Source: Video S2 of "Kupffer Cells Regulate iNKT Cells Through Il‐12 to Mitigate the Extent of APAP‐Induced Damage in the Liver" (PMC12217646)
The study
The authors use intravital microscopy of the liver in anaesthetised mice, with molecular assays, to study how immune cells, especially invariant natural killer T (iNKT) cells and Kupffer cells, behave during liver injury caused by an acetaminophen (APAP) overdose.

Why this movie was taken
It shows iNKT cells in the liver of a living Cxcr6-Gfp/+ mouse after APAP (200 mg/kg, intraperitoneal, after an overnight fast). Green: GFP cells, taken as iNKT cells; the methods describe removing NK cells with anti-asialo GM1 antibody. Red: liver sinusoids, labelled by injected Alexa Fluor 647 anti-CD31 antibody. Single panel, both colours merged, 20x objective. The caption says 30 min of recording; the general methods give 2D images every 30 s and 15 min videos, so the exact frame interval is unsure. The time after APAP is not given in the caption (the study imaged at 0, 8 and 16 h). No clock or scale bar is visible in the two frames seen.

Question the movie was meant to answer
After APAP, where are the green cells relative to the sinusoids, and how do their number, position and movement behave over the recording?

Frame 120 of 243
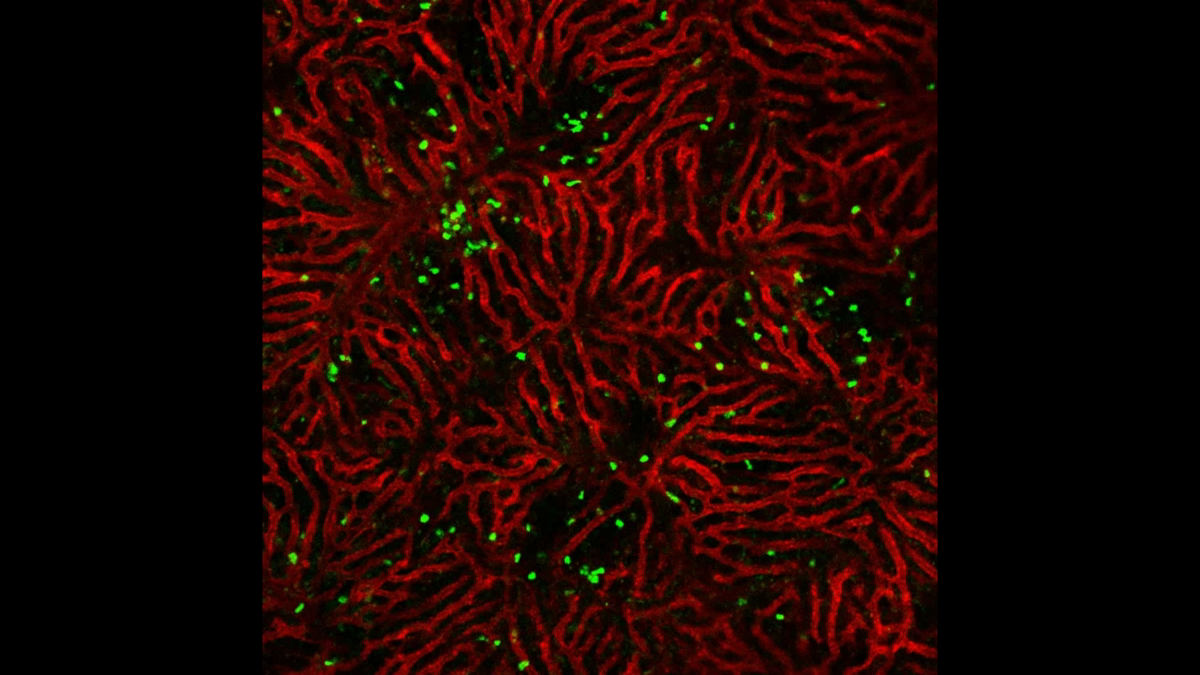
The liver's sinusoids are capillaries running between plates of hepatocytes, carrying portal and arterial blood to central veins. CD31 labelling outlines their endothelium here as long channels converging on several hubs, probably central veins. Hepatocytes are unlabelled and occupy the dark strips between channels. In healthy mouse liver, CXCR6-GFP cells, many of them iNKT cells, are known to crawl inside sinusoids, with or against the flow, and CXCL16 from the endothelium supports their survival there; activating signals can make them stop. Acetaminophen is converted to toxic NAPQI mainly by hepatocytes around central veins, so injury should begin there. The recording asks whether the GFP cells keep patrolling, arrest or gather as this damage develops.

At this moment the sinusoidal network is largely continuous, but the GFP cells are unevenly spread: some lie singly along sinusoids, while others form groups, the densest beside a convergence point, in patches where CD31 is weak. That might reflect recruitment to injured tissue, but these patches could also be portal areas, poorly labelled vessels or tissue out of focus, so cells there cannot be called extravascular. Most GFP cells are compact and rounded, a few elongated as crawling lymphocytes often are; one frame cannot show whether they move. Other CXCR6-expressing T cells may be among them.

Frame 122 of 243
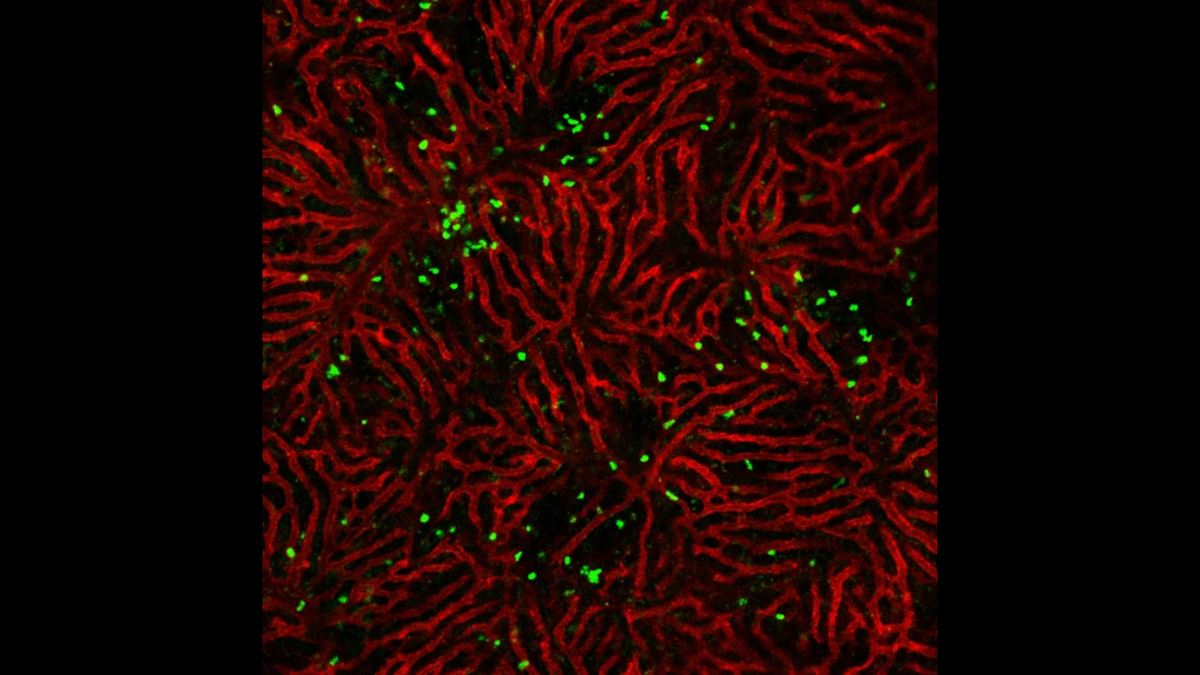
Nearly all GFP cells hold their places over this step, and the dense group beside the convergence point keeps nearly the same arrangement. A few cells change shape in place: an elongated cell at a sinusoid near that group shortens into a compact form, and neighbours in the looser group beyond it shift slightly against each other. Such small changes would fit lymphocytes remodelling their actin cortex while anchored by adhesion or contact, though a slight tilt or focus shift could alter their outlines too.

The recording holds 62 distinct images, each shown twice, so the stated 30-s interval matches the stated 30 min and this step is one interval of about 30 s. None of the cells that can be followed moves by more than a cell width, whereas in the same study's recording of untreated liver roughly one cell in five does so in that time. That already hints at slowing, but one step cannot separate arrest from a patrol pause. No GFP cell clearly enters or leaves a group, so gathering is not visible here. The sinusoids keep their layout; small changes in CD31 sharpness are probably focus, not endothelial damage.

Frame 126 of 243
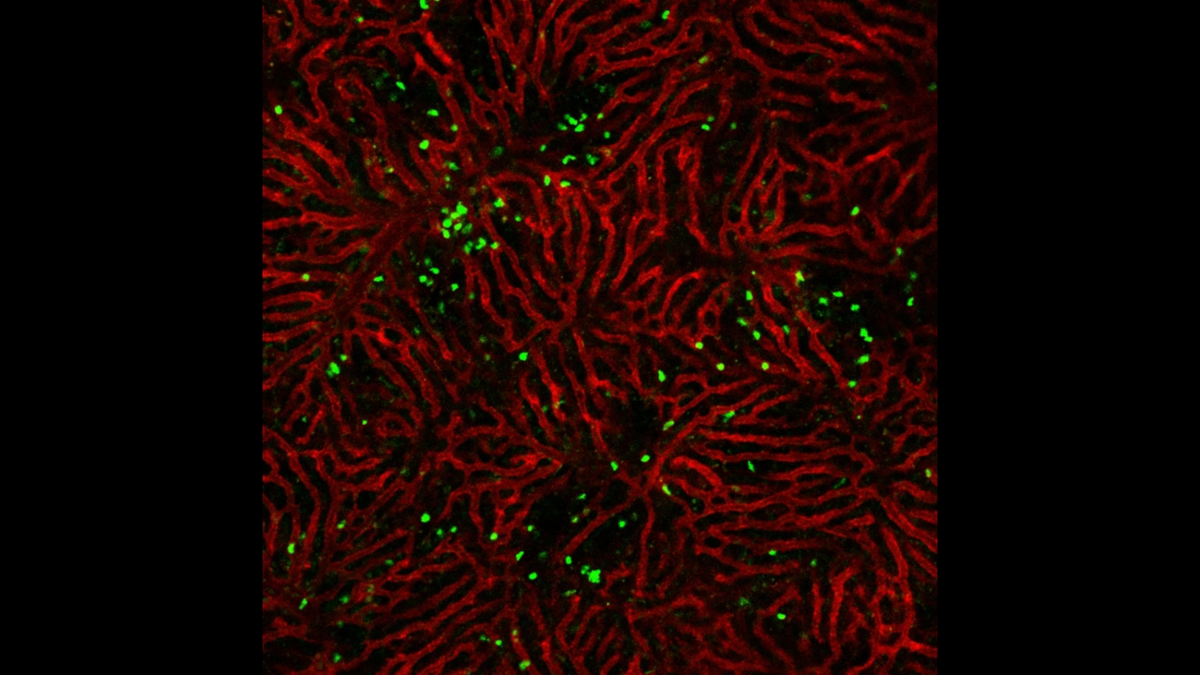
Most GFP cells remain where they were, while a few make short, local moves, so crawling is slow and unsynchronised rather than wholly switched off. An elongated cell on a sinusoid shifts along it by roughly half its length toward a nearby convergence point and shortens as it goes, as a lymphocyte does when its rear retracts; passive drift is unlikely, since its neighbours hold still. In the looser patch with weak CD31, two cells edge in the same direction while others beside them stay put. Compact cells overlying sinusoids nearby barely change.

About 1.5 min have passed since the first note. In the same study's untreated liver, more than half of the GFP cells have left their site after only 1 min, so the stillness here leans clearly toward slowed or adherent cells, perhaps held by integrins or activation signals, although normal patrol includes pauses too.

The dense group shuffles slightly without a clear arrival or departure. One cell that brightens in place probably entered the focal plane. The CD31-labelled network keeps its layout.

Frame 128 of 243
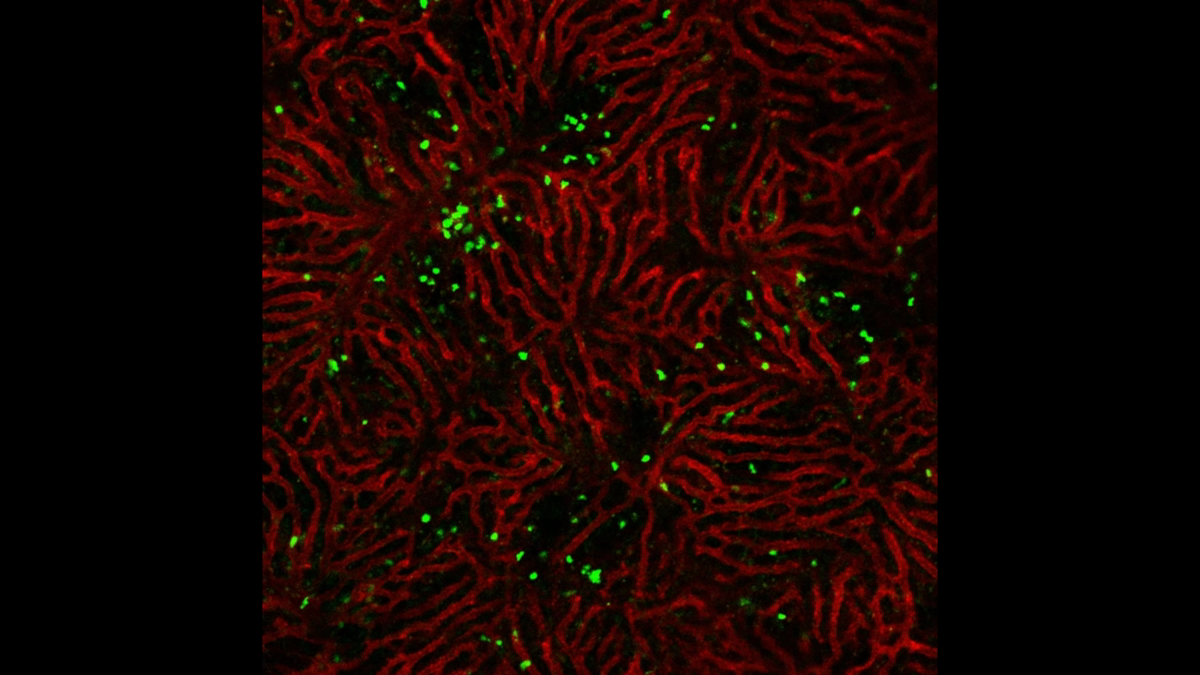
Nearly all the GFP cells stay in place, and what motion there is comes from a few cells changing shape or shifting by less than a cell length. Near one convergence point, an elongated cell on a sinusoid shortens, its outer end drawing in toward the hub, as a crawling lymphocyte's rear retracts. Another just across the hub becomes longer and fainter and edges the same way, though its dimming suggests it is also leaving the focal plane. Compact cells close to both hold still, so tissue drift is an unlikely cause.

The three compact cells overlying sinusoids farther out have now kept their sites since the last note, one only deforming slightly. Cells washed along by blood would be gone, so these are probably adherent. The large groups neither visibly gain nor lose members. With only about 30 s elapsed, this step alone cannot separate arrest from a patrol pause. The CD31-labelled network stays continuous.

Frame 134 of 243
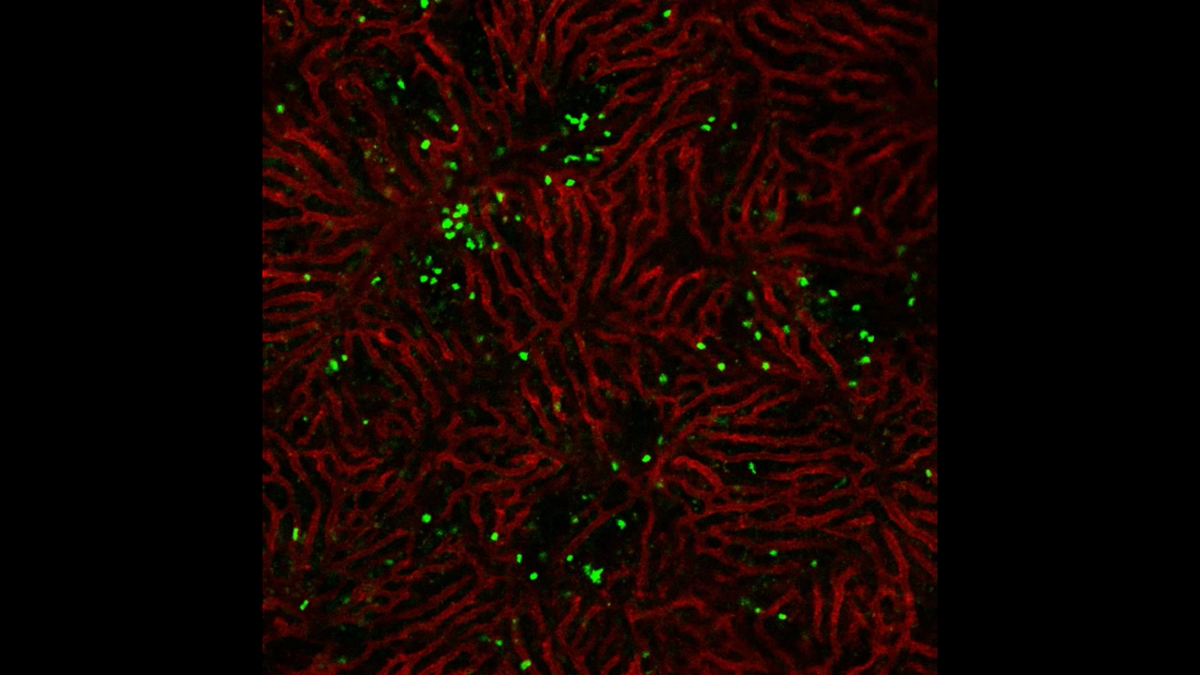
Most GFP cells still hold their sites, while a small minority keeps moving along the sinusoids. At the edge of the dark patch above the lower hub, one elongated cell moves steadily toward that hub by about a body length, slowing and getting smaller and dimmer; compact cells nearby barely shift, so this is probably crawling. An elongated cell farther along the neighbouring sinusoids thins and fades almost completely while edging less than a body length the same way. That gradual loss fits a cell slipping out of the focal plane as it follows its vessel better than sudden release into blood flow, or death, though a 2D image cannot settle it.

The three compact cells overlying sinusoids have not moved for another 1.5 min, making firm adhesion likelier than a brief pause. The dense group rearranges internally without clear arrivals or departures. CD31 dims across the whole field while the network keeps its layout, so this suggests focus or bleaching, not endothelial loss.

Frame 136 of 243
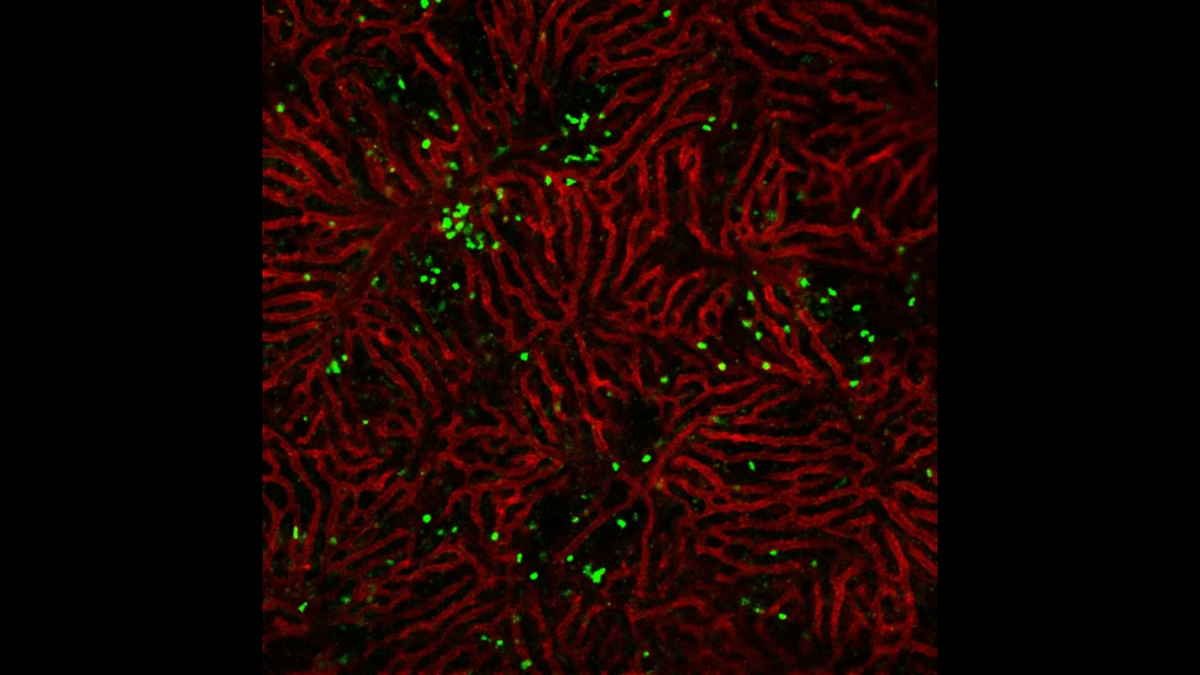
The GFP cells mostly stay anchored while a few remodel their shape, so their cortex is active even without net travel. A solitary cell among the sinusoids on the far side of the upper-right hub stretches from compact to rod-shaped with its centre almost fixed, as a lymphocyte does when it polarises or aligns with a vessel. Another, among the long parallel sinusoids beside the lower hub, does the reverse, shortening from a thin form without moving along them. Neither counts as a completed migration step.

The three compact cells overlying sinusoids hold position again, adding to the case for firm adhesion. The groups keep their layout; a few cells brighten or fade in place, which fits small depth changes better than arrival or departure.

CD31 brightens and sharpens across the field, so the earlier dimming was a reversible focus or depth change, not bleaching. The endothelial network is still continuous, with no visible new break in the sinusoids.

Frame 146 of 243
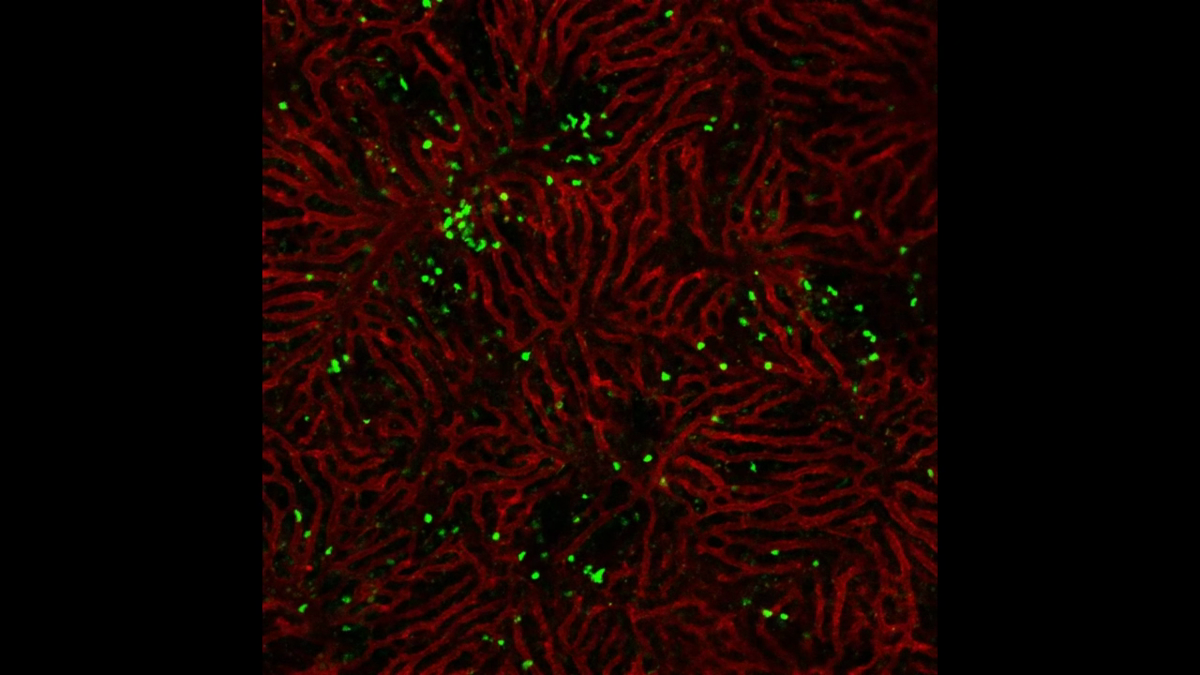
Over this longer interval, about 2.5 min, most GFP cells stay attached at their sites while still reshaping. The solitary cell beyond the upper-right hub, which had stretched into a rod, becomes compact again in almost the same place, so that stretch did not begin a migration run. In the looser group beside that hub, one cell becomes irregular and then compacts without leaving, probably extending and withdrawing protrusions.

Real crawling does occur among the sinusoids near the field's edge. There a rod-shaped cell climbs steadily along one vessel by more than a cell width, at about a lymphocyte's width every 30 to 60 s at most, while a second cell creeps in along a side branch. A bright group there is therefore assembled partly by local crawling. At another edge site extra bright cells show no path in, so entry into focus is equally possible. Cells on CD31-labelled vessels near the lower hub brighten gradually in place, and one in the dark patch below it fades; depth change explains both better than recruitment or loss.

The three compact cells still hold, now for about 6.5 min, so sustained adhesion is likelier than a pause. The sinusoids keep their layout.

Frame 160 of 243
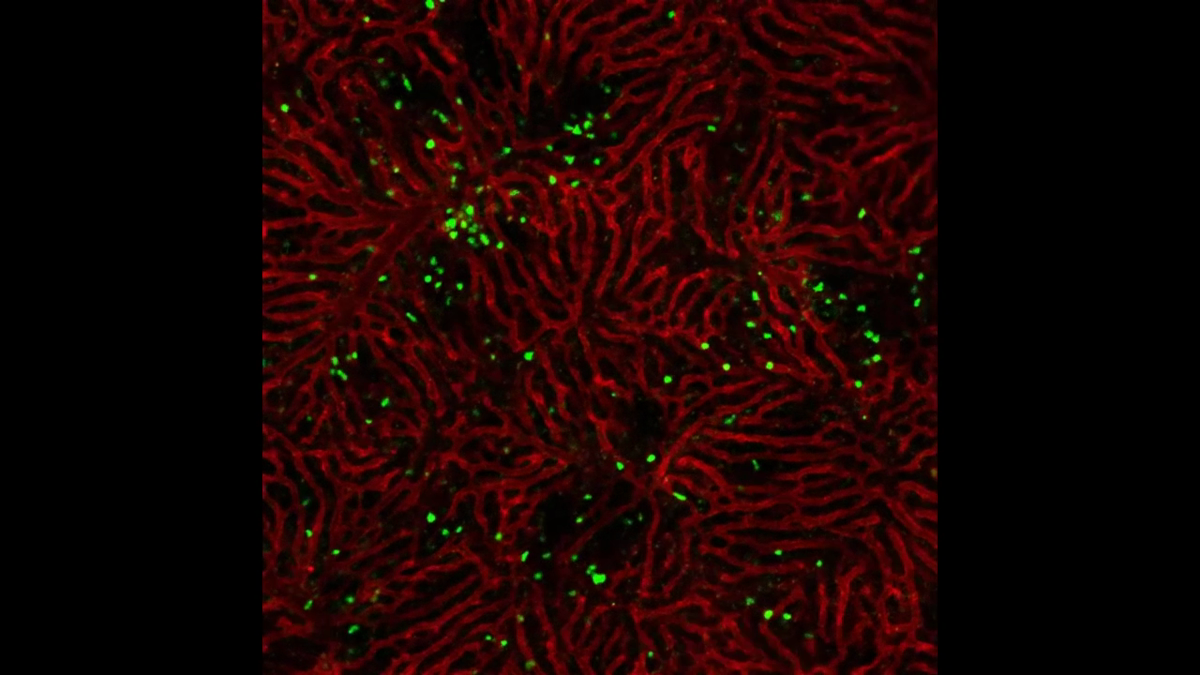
A minority of GFP cells crawls while most stay adherent, so the halt applies to individual cells and is not a general loss of motility: about one followed cell in ten shifts by more than its own width in these 3.5 min. One cell on a sinusoid beside the lower hub creeps outward, away from the hub, by about a body length. On the neighbouring sinusoid, the cell that had earlier drawn in to the hub, and waited there dim and compact, stretches into a rod and crawls back out along the same vessel by about two cell widths; it can be followed from image to image, so this is a true reversal. A cell at the far edge of the looser group also advances as it stretches. Crawling therefore goes both toward and away from hubs, which argues against a strong common chemotactic pull. If a compact cell is about 8 µm wide, the rod covers roughly 5 to 6 µm per min, only just above the 5 µm per min used elsewhere to separate crawling from slowed or arrested iNKT cells (PMC5585239).

Cells in the two upper groups round up and reshuffle, and a small clump farther left loosens, so their contacts are probably dynamic. One cell below the looser group brightens in place, more likely entering focus than arriving. The three compact cells have held for about 10 min, and the CD31-labelled network stays continuous.

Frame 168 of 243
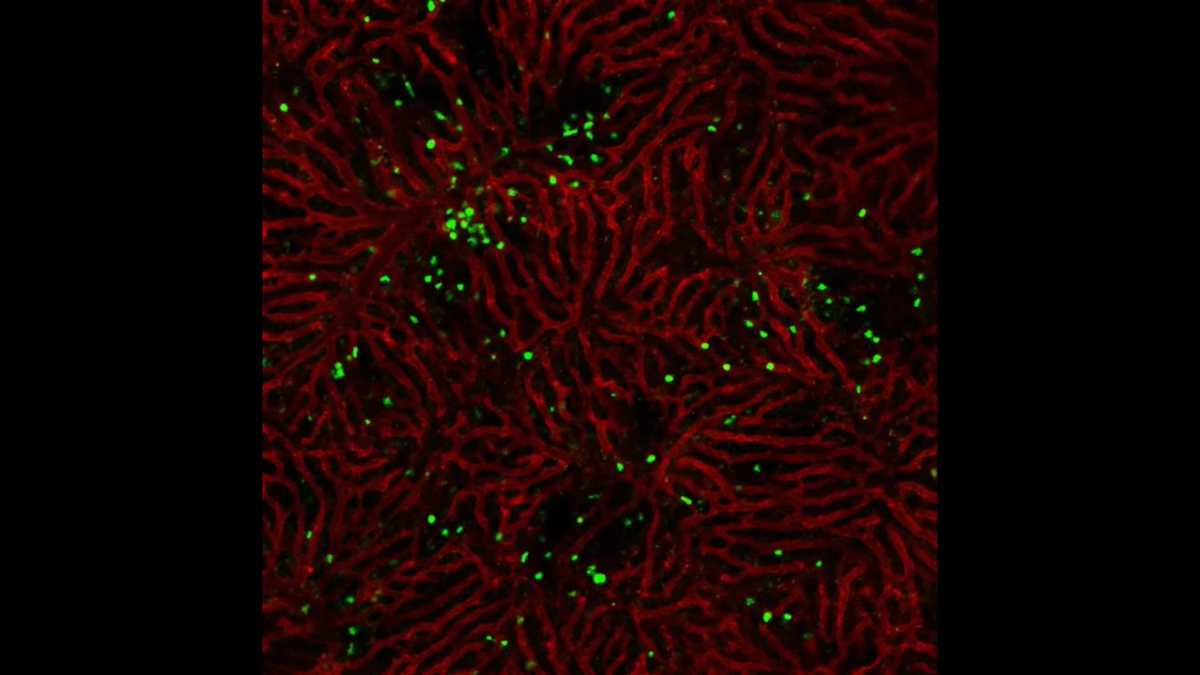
The GFP cells continue to combine sustained adhesion with local shape changes, and their contacts prove reversible: the small clump at the left that had loosened draws together again. The group above the densest one does the opposite, spreading slightly as one member stretches into a rod. Lymphocytes making and breaking short contacts would produce this, with no clear net recruitment.

The elongated cell just outside the lower hub creeps farther outward by under a body length, continuing its crawl away from the hub. Below the looser group, a compact cell on a sinusoid narrows and shifts slightly onward. It probably polarises to crawl, but it also dims, so some of the change may be depth. Several members of the looser group fade alongside the nearby CD31, which fits a focus shift better than departure or death.

The three compact cells stay put, now for about 12 min. The sinusoidal layout is unchanged.

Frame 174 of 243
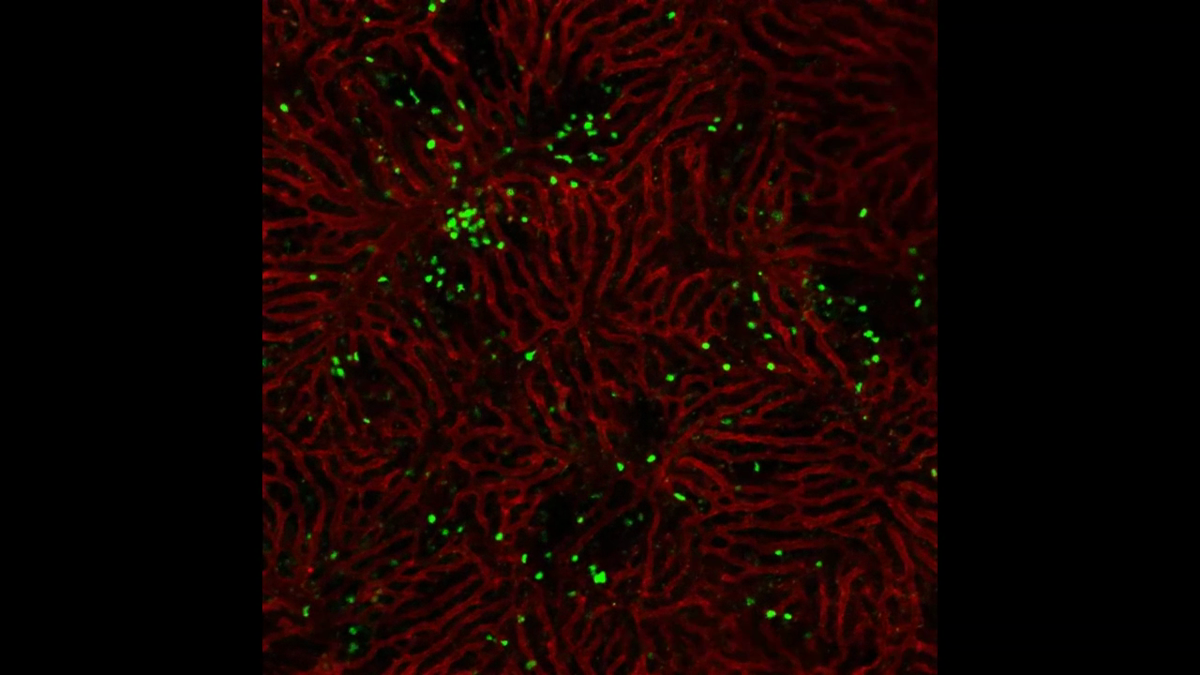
The GFP cells remain mostly adherent, and one that had been crawling now turns back: the elongated cell outside the lower hub shifts toward the hub by less than a body length, undoing part of its outward creep while nearby cells hold still. Patrolling iNKT cells are known to change direction within sinusoids (PMC5585239), and this local backtracking is further evidence against a steady pull in either direction.

The left clump loosens again into separate cells, so its contacts are still reversible, and the rod-shaped member of the group above the densest one shortens back to a compact form. Below the looser group, the cell that had narrowed lengthens and brightens almost in place; its earlier onward shift has not become a migration run. A cell near the field's centre puts out a small protrusion without leaving.

A few cells fade in place, probably through depth change. The three compact cells hold, for about 13.5 min, and the CD31-labelled network stays continuous. The large groups show no clear net recruitment.

